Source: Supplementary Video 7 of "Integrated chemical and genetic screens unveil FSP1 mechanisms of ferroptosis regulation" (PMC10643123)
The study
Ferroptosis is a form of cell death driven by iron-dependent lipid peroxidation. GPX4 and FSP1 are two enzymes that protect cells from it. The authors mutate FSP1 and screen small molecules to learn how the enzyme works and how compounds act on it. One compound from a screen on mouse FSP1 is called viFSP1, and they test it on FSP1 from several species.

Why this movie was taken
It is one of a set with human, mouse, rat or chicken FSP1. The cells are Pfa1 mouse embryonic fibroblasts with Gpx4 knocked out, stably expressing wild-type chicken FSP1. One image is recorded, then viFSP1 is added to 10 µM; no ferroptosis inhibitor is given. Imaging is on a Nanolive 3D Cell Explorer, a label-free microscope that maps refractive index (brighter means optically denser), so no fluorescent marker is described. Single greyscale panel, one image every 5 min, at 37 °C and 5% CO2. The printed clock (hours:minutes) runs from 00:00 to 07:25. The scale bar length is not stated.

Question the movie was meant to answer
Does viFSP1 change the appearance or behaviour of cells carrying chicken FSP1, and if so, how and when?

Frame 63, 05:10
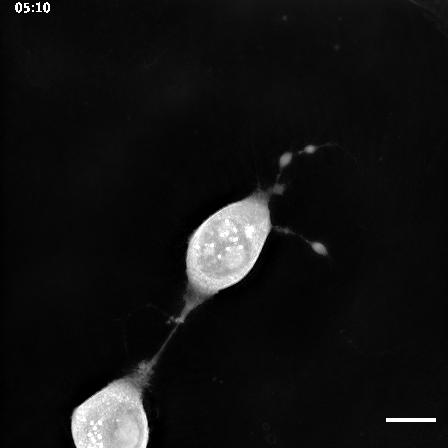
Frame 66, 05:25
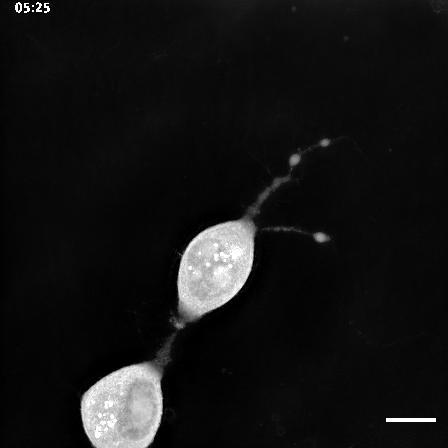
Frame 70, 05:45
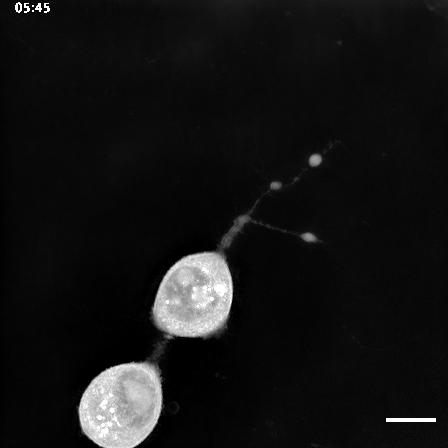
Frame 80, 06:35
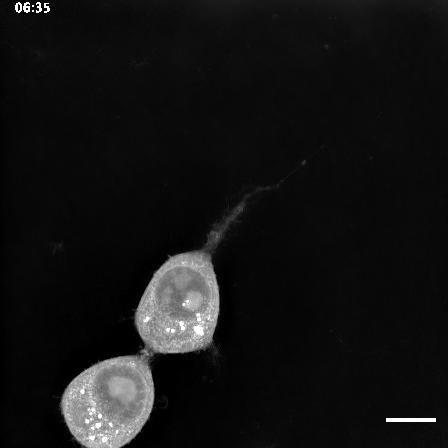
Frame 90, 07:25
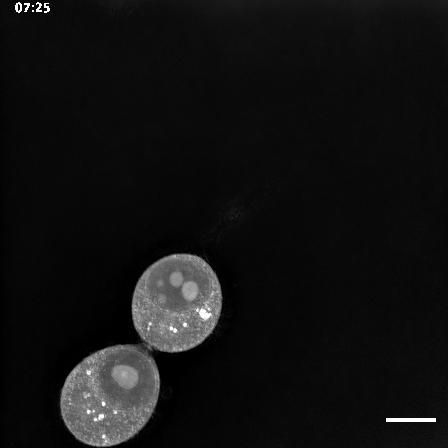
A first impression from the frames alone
Both chicken-FSP1 sisters pale and broaden together hours after viFSP1, having first migrated and divided. Seen: from about 05:50 cytoplasm and nucleoplasm dim steadily in both sisters. Their outlines broaden, spikes and stalk disappear, and both end smooth and nearly round without rupture. Established: ferroptotic cells take in water before the membrane fails. Inference: viFSP1 probably inhibits chicken FSP1, and the long delay reflects the time needed to exhaust remaining antioxidant capacity. This directly answers the movie's question, though it rests on one sister pair.

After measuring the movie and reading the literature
Two sister cells swell and pale together
About 5 h 45 min after an FSP1-blocking compound was added, the only two cells left in view, still-linked sisters, swelled and paled starting about 5 minutes apart; this fits the known swelling stage of ferroptosis, but neither death nor its cause was measured here.

The decisive controls are missing: there is no vehicle movie and no lipid-peroxidation or membrane dye for chicken-FSP1 cells. What follows about cause is inference.

What is seen is clear. A Gpx4-knockout fibroblast carrying chicken FSP1 divides after viFSP1 is added. Its daughters crawl apart, stay bridged, retract and become compact and bright. From about 05:45 both of the two cells that can be followed pale and enlarge. Outlines grow 1.23-fold and 1.30-fold while median brightness above background falls to 0.58 and 0.56. Onsets are one frame apart, at frames 70 and 71. Processes withdraw and no rupture is visible. The rounding, however, is mostly earlier: the lower sister is as round at frame 70 as at frame 90.

This is unlikely to be a display fault. Background is flat, thresholds agree, and nucleoplasm and cytoplasm fade by roughly 40% while nucleoli fade by about 20%. Dilution by water fits; a rough volume estimate accounts for most of the fading.

In the other movies without liproxstatin-1, 4 of 7 cells seen whole swell and pale (human 2/2, mouse 1/2, rat 1/3). Three do not: a blebbing mouse cell, a shrinking, blebbing rat cell and a respreading rat cell. Swelling is therefore a common but not universal course under the drug. In 2 of 2 liproxstatin-1 movies opened, cells look spread and keep dividing, but they could not be measured singly, and their summed foreground also pales slightly as they spread. Paling alone is not diagnostic, and debris in the human movie shows late focus drift.

Ferroptotic swelling before membrane failure is the best explanation, at about 80%. The source paper already shows that viFSP1 reduces viability of chicken-FSP1 cells, with an EC50 of 2560 nM against 64-170 nM for mammalian enzymes, and cites these videos there. It does not, in the parts read, measure swelling. The reader's reason for the delay, exhaustion of antioxidants, is untested, and the delay is not clearly longer than in human or mouse cells.

Rounding and swelling before rupture are established; the nearest paper opened is PMC8167089, with PMC10987646. The only unreported detail is the near-simultaneous onset in one bridged pair. Spread between touching cells is known (PMC11947162), but shared age or chance explains one pair equally well. Many sister pairs, bridged and separated, compared with unrelated neighbours, would be needed. The finding is real and ordinary.

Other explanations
1. Gain, focus or calibration drift, about 4%. Against: flat background, sharp edges, nucleoli fall less than nucleoplasm, and human cells begin to dim at different times. For: a debris spot in the human movie falls from 78 to 29 late on, so focus drift occurs in this set. 2. Respreading or flattening after division, about 8%. For: daughters pale on respreading with Lip-1, and Lip-1 foreground also pales slightly while its area grows (chicken frames 57-89, 64 to 58, 36243 to 36931 px; human frames 57-79, 44 to 40, 87612 to 98012 px). Against: the sisters lose processes and put out no lamellae, and end compact. 3. Off-target, phototoxic or other lytic swelling, about 8%. Against: same imaging with Lip-1 lacks it in 2 of 2 movies by eye. For: not every drug-only cell swells (3 of 7 do not), and Lip-1 rescue shows ferroptosis, not that FSP1 is the target. 4. Synchrony by spread through the bridge versus shared history: cannot be separated with one pair.

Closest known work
Nearest: PMC8167089 (opened, passages): single NIH-3T3 cells in ferroptosis show Ca2+ rise, rounding and a swelling bleb before membrane breakdown, delayed by large osmoprotectants. Same order of events; differs in inducer and in having no refractive index. PMC10987646 (opened, passages): swelling precedes NINJ1-dependent rupture; cites Riegman 2020 for the osmotic model. PMC10643123 (opened): same cells and drug, viability only. PMC11947162 (opened, passages): ferroptosis spreads with a delay to directly adjacent cells; no sister-cell passage found by keyword. PMC11174527 (opened, passages): holographic tomography of fixed ferroptotic neuroblastoma cells, described as similar to normal; other inducer. Left as new: only the label-free view of the swelling stage in chicken-FSP1 cells, and the close timing of one bridged sister pair.

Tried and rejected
Global drift: not supported by background or compartment contrast. Threshold artefact: three thresholds agree. Lip-1 per-cell measurement: attempted, but the chicken cells merge into one cluster and the human cells into a few fragments, so it cannot count as a per-cell negative; the Lip-1 contrast is by inspection. Nearest-centroid tracking in the drug-only movies loses the first human cell's true outline once it is translucent (area 7328 at frame 79 is under-segmented), so its frame 65 value is quoted. Droplet brightness is saturated. Synchrony could not be tested: a linked human pair could not be traced. Searches found no paper on synchronous ferroptosis of sisters; that is limited.

